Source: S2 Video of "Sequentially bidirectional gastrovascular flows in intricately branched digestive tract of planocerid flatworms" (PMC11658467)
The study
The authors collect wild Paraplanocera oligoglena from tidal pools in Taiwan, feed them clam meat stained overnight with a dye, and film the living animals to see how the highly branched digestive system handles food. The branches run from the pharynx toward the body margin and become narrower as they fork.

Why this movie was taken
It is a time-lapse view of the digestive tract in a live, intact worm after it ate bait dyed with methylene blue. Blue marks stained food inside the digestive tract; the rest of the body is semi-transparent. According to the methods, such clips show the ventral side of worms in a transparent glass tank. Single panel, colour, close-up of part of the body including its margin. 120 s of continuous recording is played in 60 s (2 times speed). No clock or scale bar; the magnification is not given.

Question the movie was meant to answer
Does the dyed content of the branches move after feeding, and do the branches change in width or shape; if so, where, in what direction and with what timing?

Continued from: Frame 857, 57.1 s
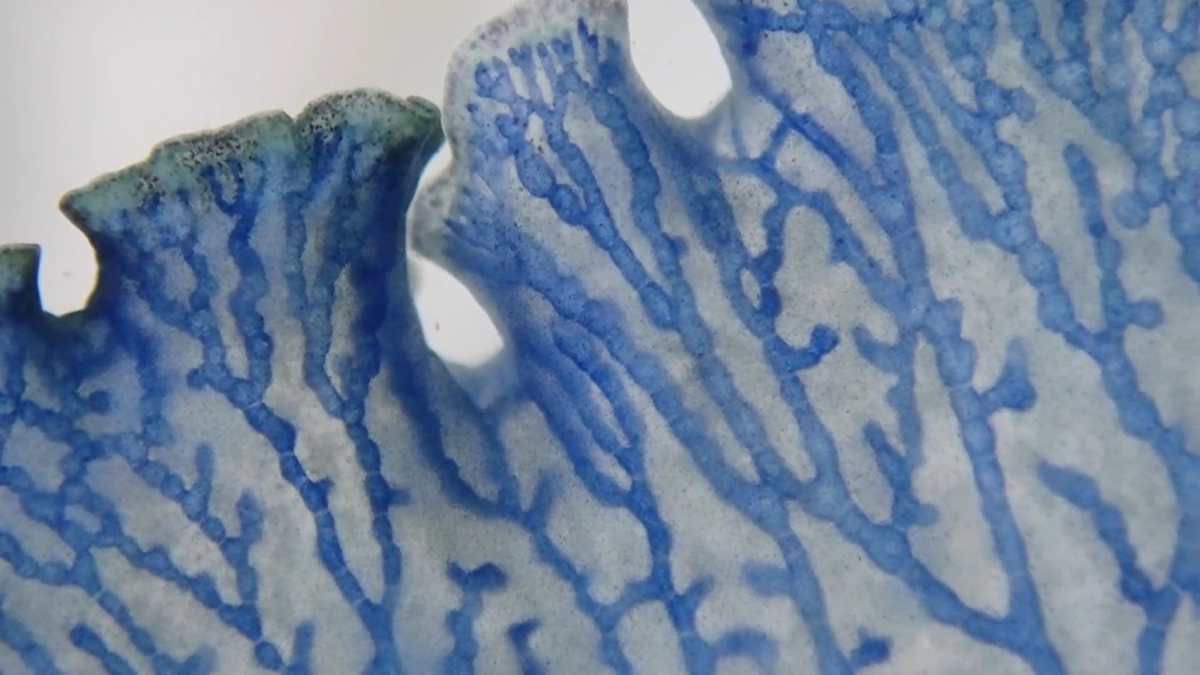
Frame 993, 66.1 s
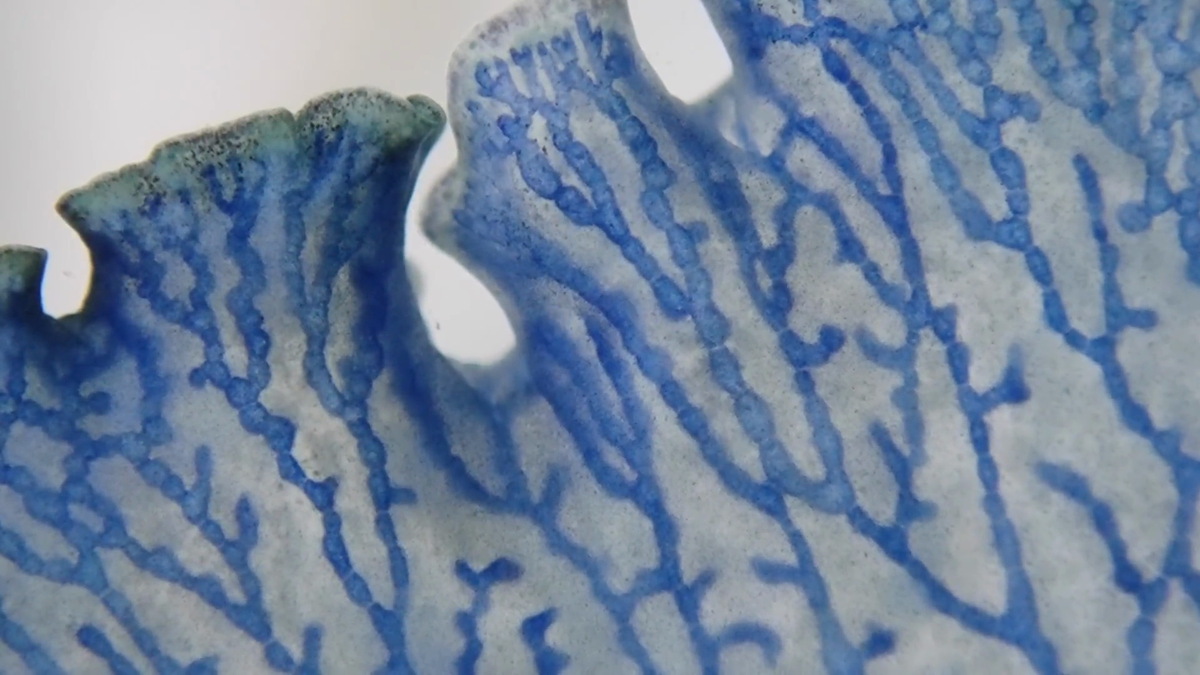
The gut sends a constriction inward along the long trunk running deep from below the notch, the clearest travelling squeeze so far. Its outer part narrows at about 58 s, its middle at 59-59.7 s and its deepest stretch at 60.7 s, so the wave takes about 3 s. The deep stretch first bulges by about a quarter, at 58-59 s, then collapses. The neighbouring trunk farther from the gap tightens inward over about 59.3-61 s. Muscle rings probably contract in sequence, driving contents toward deeper intestine, and the bulge ahead of the squeeze fits displaced fluid, though no particle shows it.

In the pale lobe beside the gap, the inner part of the chains collapses at about 57.5-58.6 s and their common trunk narrows inward until about 60.5 s, while the outer beads swell by about 60 s. A squeeze that starts midway along a branch could thus push contents both inward and back toward the margin. The inner part then refills as separate pale beads over about 6 s, while the outer beads slowly shrink and darken, as if returning that fluid. Sharp necks reappear in formerly smooth tubes, supporting reversible rings that divide the lumen.

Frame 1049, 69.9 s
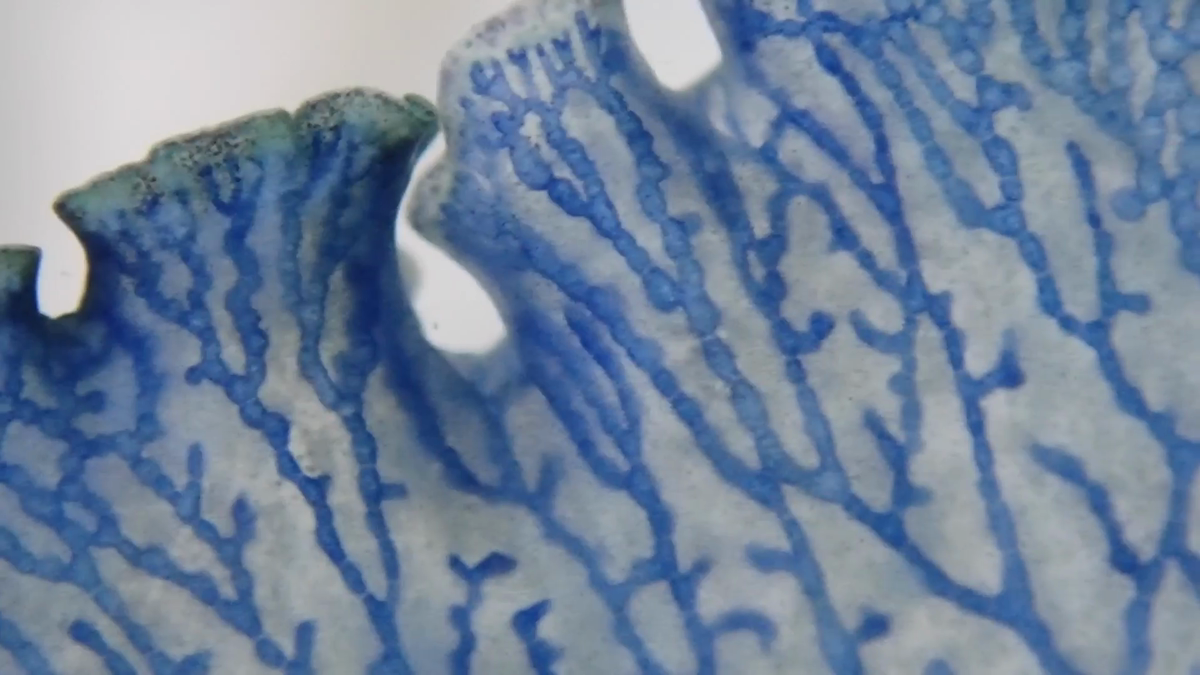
The gut mostly holds its shape for these 4 s, a pause between the rapid squeezes seen earlier. In the lobe beside the fold gap, the chains stay divided into beads and the neck just inside their junction remains a sharp cleft. Muscle rings can therefore probably hold tension for seconds while the segments between them stay full, which could keep food against the absorptive lining.

The slow refill continues weakly: the innermost bead of one lobe chain rounds up by about 68-69 s, while the pale bead nearer the margin shrinks slightly. This small opposite change fits continued inward leakage, but no particle shows the flow. The trunks that tightened below the notch show no clear recovery beyond slight widening, and the blind pockets below the gap stay dark and small, consistent with slow relaxation under local control.

Late on, margin, branches and forks all shift together, so the worm or camera moved rather than the gut alone.

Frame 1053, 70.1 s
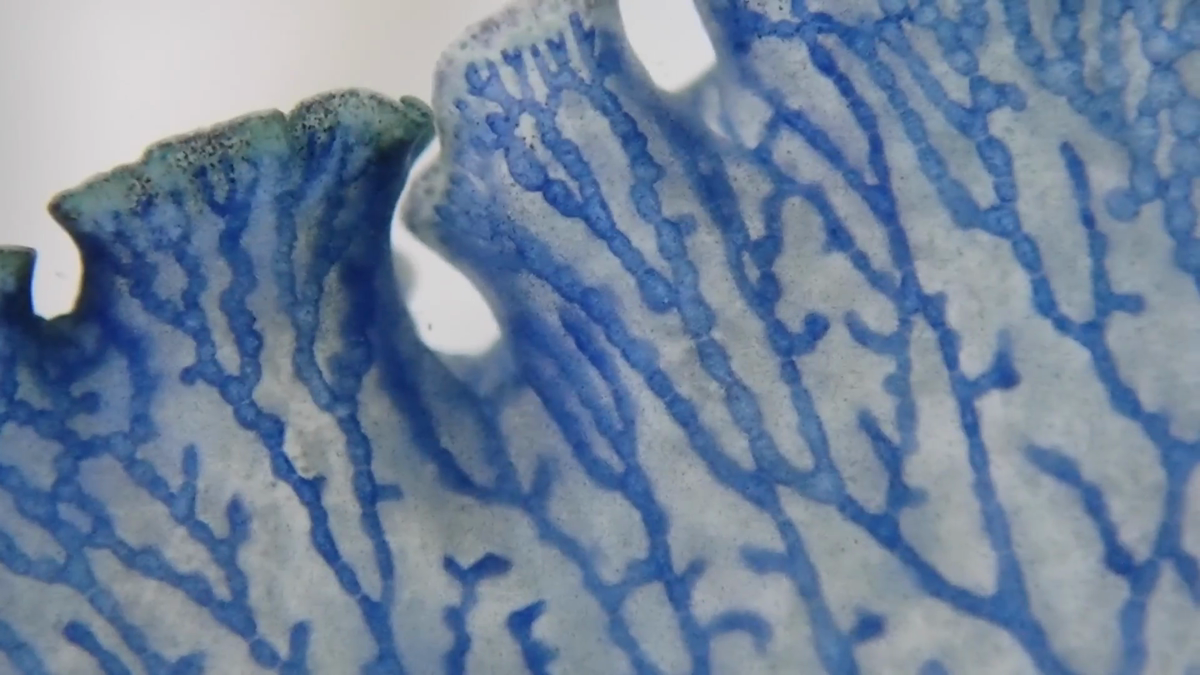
The gut does not visibly change over this fraction of a second. Beads, necks and shrunken blind pockets keep their widths on both sides of the fold gap, and the cleft inside the lobe's junction stays closed down. Margin, forks and branches continue the small shared shift noted above, so the worm or camera is moving, without any sign of pumping by the gut. Slightly crisper branch edges come from sharper focus and should not be read as contraction.

This extends the pause only trivially. Even the fastest collapses seen so far took about a second, so a squeeze just beginning could easily go unnoticed in so short a time.

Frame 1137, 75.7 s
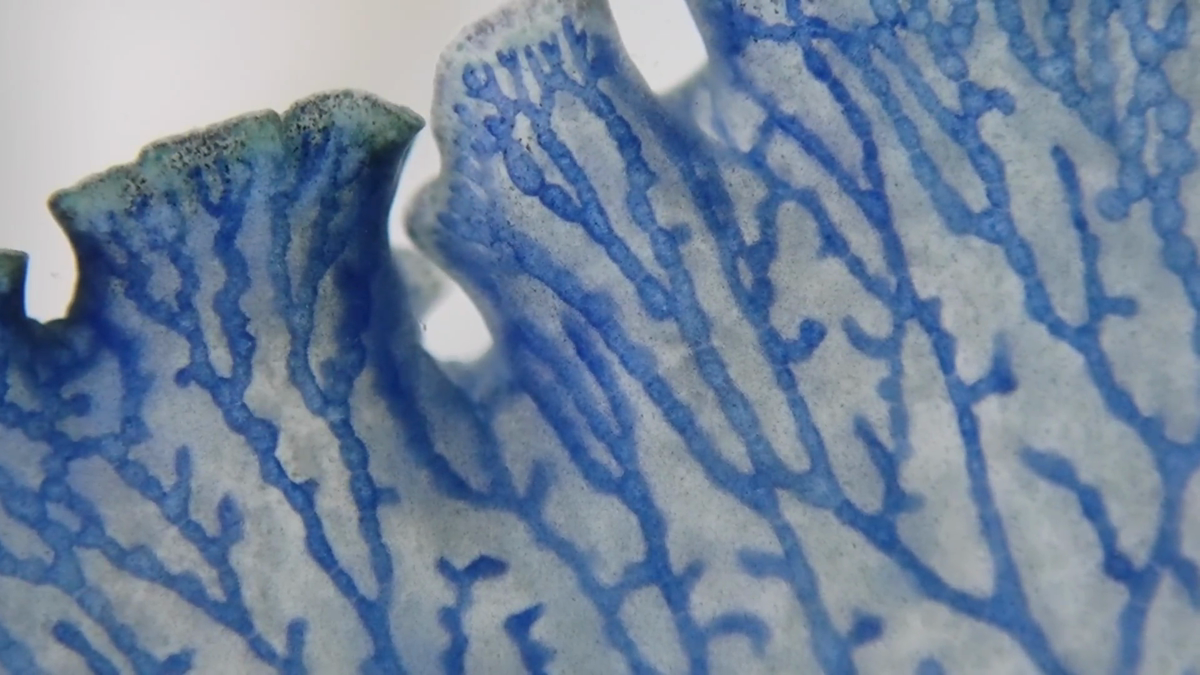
The gut leaves its pause through slow, local redistribution, with no rapid squeeze. In the lobe beside the fold gap, the inner chain below the persistent cleft loses much of its beading over about 5 s: its necks even out while its pale swellings slim slightly. Rings there have probably relaxed and let fluid spread along the tube, while the cleft's persistence suggests that this one ring, or a fixed narrowing, behaves independently. Nearer the margin, one bead rounds up as the chain just inside it thins, a small outward shift that hints at backflow, though no particle shows it.

Across the gap, the trunk below it begins to recover from the 55 s squeeze, with its dark, narrow segments rounding into slightly wider beads. That again fits slow refilling after fast contraction. Blind pockets there stay small and dark.

Separately, the pigmented fold's tip draws clear of its neighbour, while a translucent flap of margin moves in and out of the gap, probably body-wall movement rather than gut pumping.

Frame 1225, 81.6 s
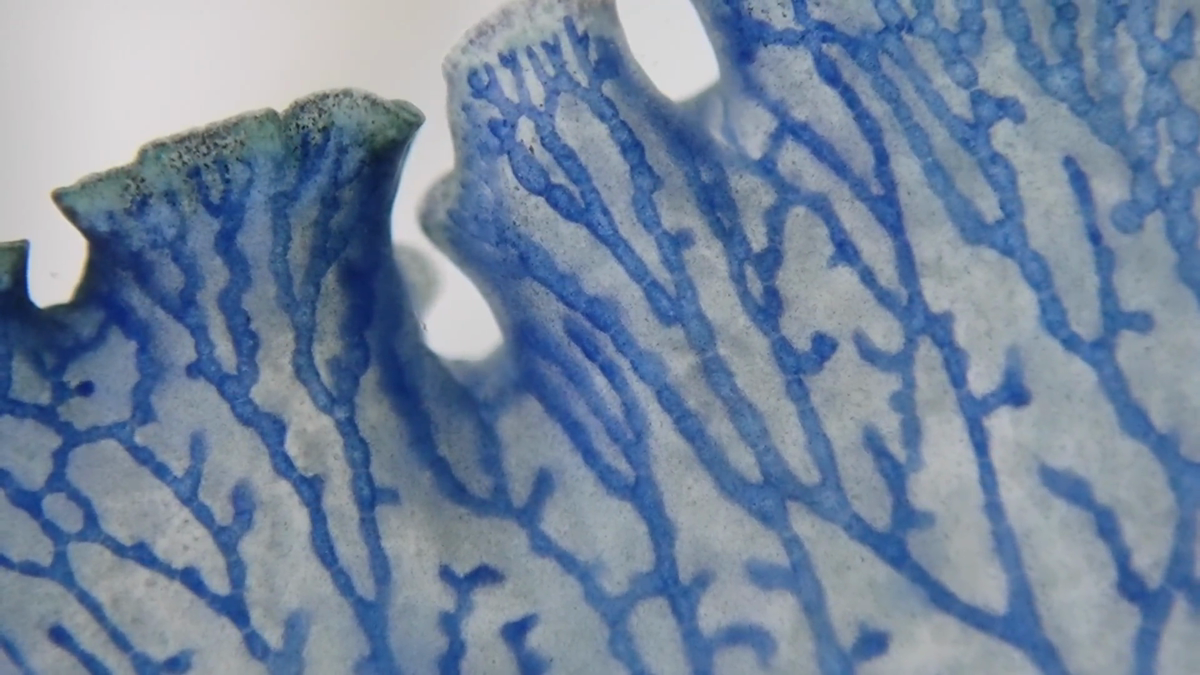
The gut squeezes the meshwork under the pigmented fold, on the side farthest from the fold gap, ending the quiet spell. Its pale, beaded tubes swell at about 76-77 s, then become thin, dark and fairly even by 78.7 s. Sharper focus exaggerates this, but the unstained parenchyma inside the mesh opens up as the tubes shrink. The squeeze then moves down the deeper chain, from about 77.5 s near the margin to 79-81 s at its deep end, where the tube bulges before it slims. Muscle probably contracts in sequence, driving contents inward, although no particle shows the flow. The same mesh narrowed in the same order at about 53 s, some 25 s earlier.

Several tubes appear to rejoin around islands of parenchyma, so this network may offer fluid alternative routes. One side pocket off the deeper chain swells as the mesh empties, then slims slightly, perhaps serving as a brief overflow.

The two trunks nearer the gap keep their width, so control remains regional. Below the notch, the long trunk stays as narrow as it was some 10 s earlier, so muscle tone there is probably being held rather than simply released.

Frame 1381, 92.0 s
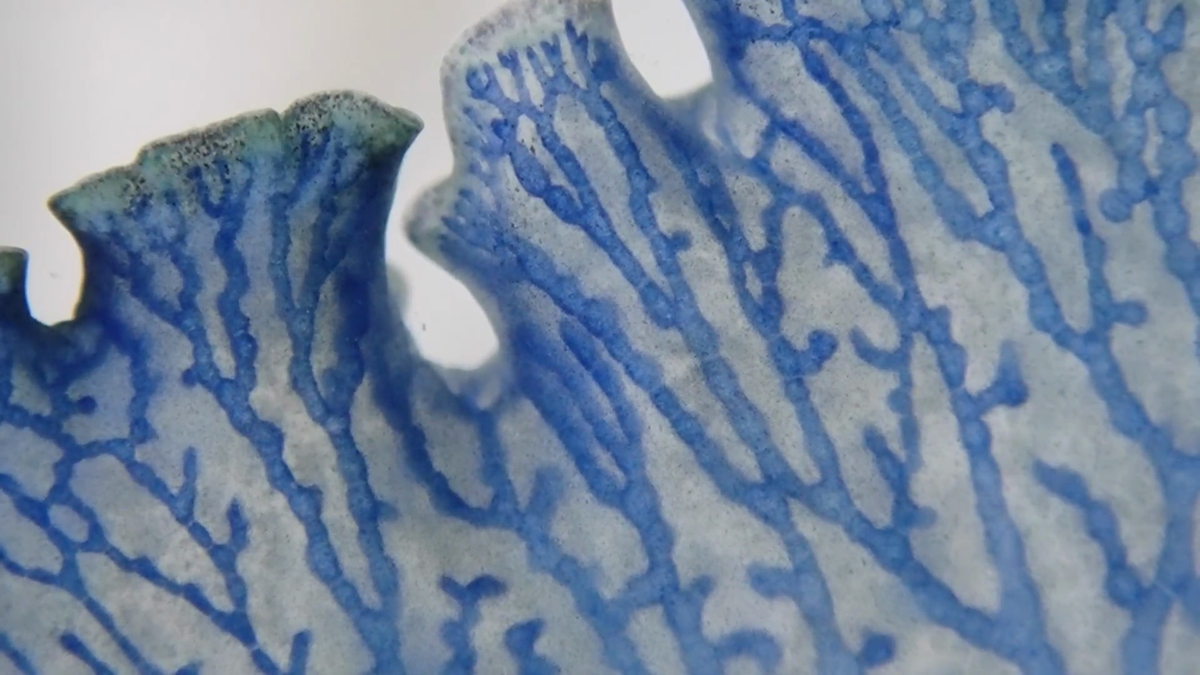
The gut relaxes and refills its inner trunks on the lobe side of the fold gap, while the mesh under the pigmented fold stays squeezed. Over about 10 s, the trunk below the gap and the forks beside it thicken, lose much of their beading and grow paler. The long trunk below the notch stays narrow until about 88 s, then widens from its deep end: the deep stretch gains about a quarter of its width by 92.0 s, the middle has begun to follow, and the outer part is still thin. Softer focus late in the interval exaggerates this, but necks open too. The marginward order suggests that muscle rings relax and admit fluid from deeper intestine, especially since marginal beads barely shrink.

Under the fold, the squeeze has reached the innermost visible stretch that was broad shortly before 81.6 s, and the overflow-like side pocket thins to a dark stub. Its contents could help refill trunks elsewhere through the central intestine, though no particle shows such a transfer.

Separately, the lobe's edge unfolds into the gap, exposing fine stained twigs near its rim; this is probably body-wall movement rather than new filling.

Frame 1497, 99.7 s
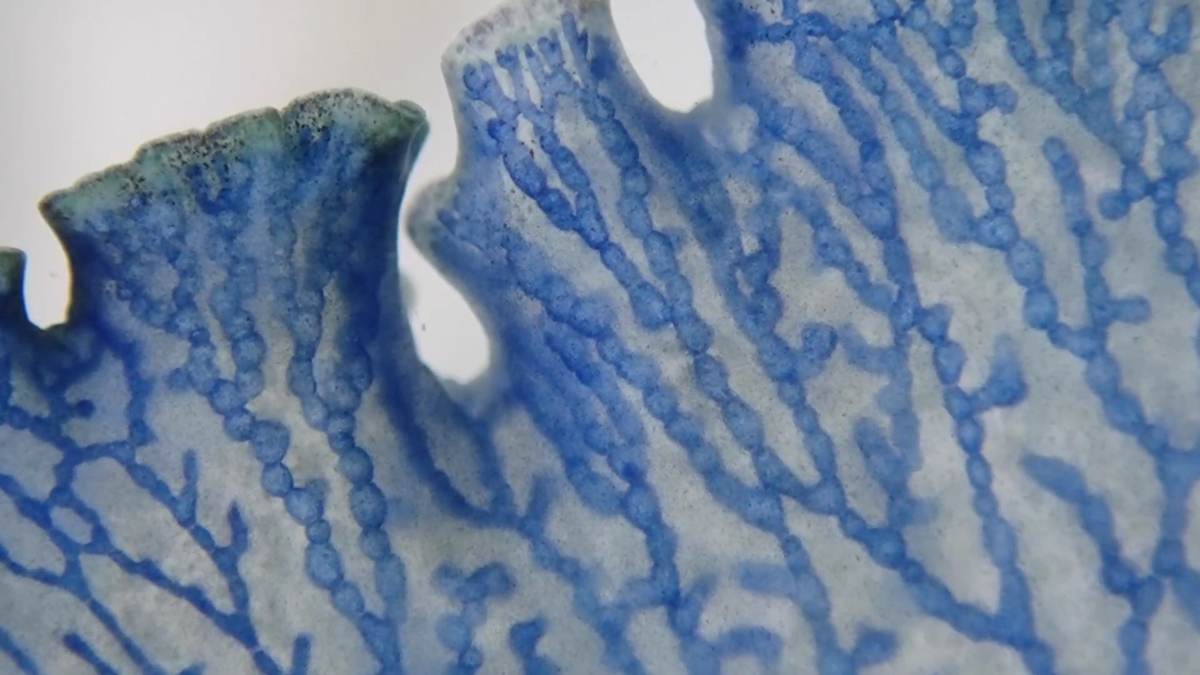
The gut fills outward and then constricts outward, repeating the marginward sequence of the first 13 s. In the two trunks under the pigmented fold nearest the gap, deep stretches widen into pale swellings at about 92.7 s, outer stretches at about 94 s, and the outermost branches only at 96-97 s. In the long trunk below the notch, the middle fills at about 91-92 s and the outer part at 94-95.5 s. These orders suggest fluid entering from deeper intestine, though no particle confirms the flow.

A constriction follows on the pale-lobe side. The wide deep junction slims first, at about 94.6 s, the middle of the long trunk at 95-96 s and its outer part at about 97 s, leaving a beaded tube; the trunk toward the lobe narrows in the same order from 95.6 to 96.7 s. In the lobe, chains thicken and pale, then sharp necks cut them into near-spherical beads between about 97 and 99.7 s. Muscle rings probably close in sequence on filled tubes, pushing content outward and partitioning it. The mesh farthest from the gap stays thin and dark, so regional control persists. Softer focus may widen the lobe's inner branches.

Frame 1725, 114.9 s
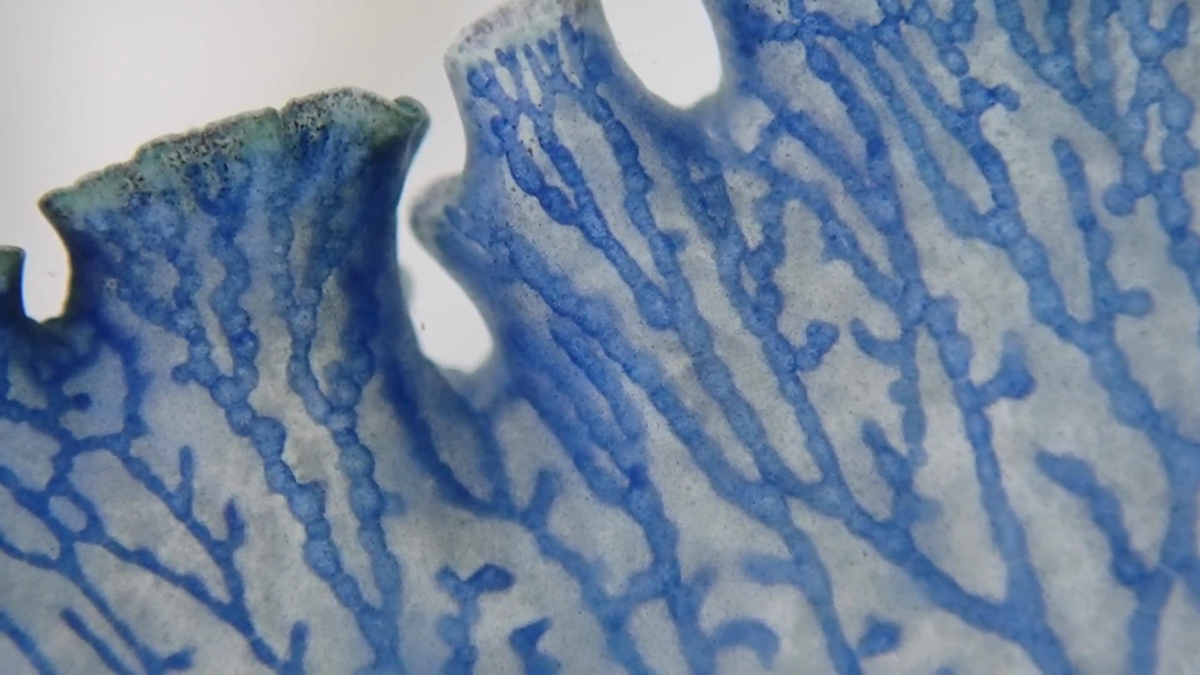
The gut relaxes many of the partitions it has just made, and bead chains on the pale-lobe side become continuous tubes again. Below the notch, the long trunk loses its beads first, within about 5 s, then thickens gradually up to its wide junction. The lobe's inner chains smooth out over about 103-110 s. Necks widen while swellings slim modestly, so muscle rings probably relax and let fluid even out along each tube. They formed in 2-3 s but take longer to disappear, again suggesting fast contraction and slow release. The two trunks under the pigmented fold hold their width and remain beaded throughout, so their rings keep more tone or some of their necks are fixed.

Beads near the lobe's tip also slim and darken as the deeper trunks widen, resembling the inward return at 18-27 s. Sharper focus exaggerates this, and no particle shows the direction of flow. The mesh farthest from the gap stays thin and dark, still following its own schedule.

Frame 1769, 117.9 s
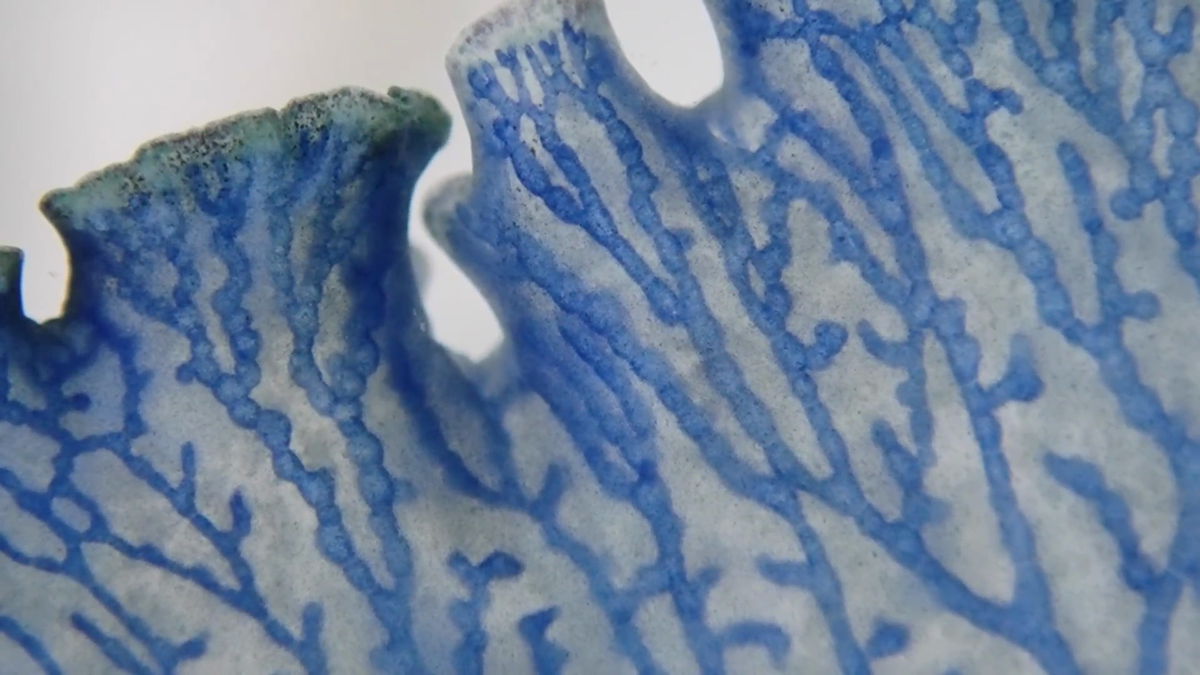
The gut largely holds its shape for these 3 s, another pause after the relaxation that made its tubes continuous. Below the notch, the long trunk and its wide junction stay full. The lobe's inner chains remain mostly open, and the two trunks under the pigmented fold still carry rounded swellings. The mesh farthest from the gap stays thin and dark, except that its deepest visible stretch begins to widen slightly near the end. Tubes can therefore rest either open, beaded or narrowed for seconds, which suggests that muscle tone is set region by region. No travelling squeeze appears. Slight crispening of beads and side pockets comes mainly from focus.

The body wall keeps moving: the fold's tip gradually reaches toward the lobe and narrows the gap's outer opening, while nearby branches shift without changing width. Fold movement can thus occur without obvious pumping, supporting separate gut and body-wall control.

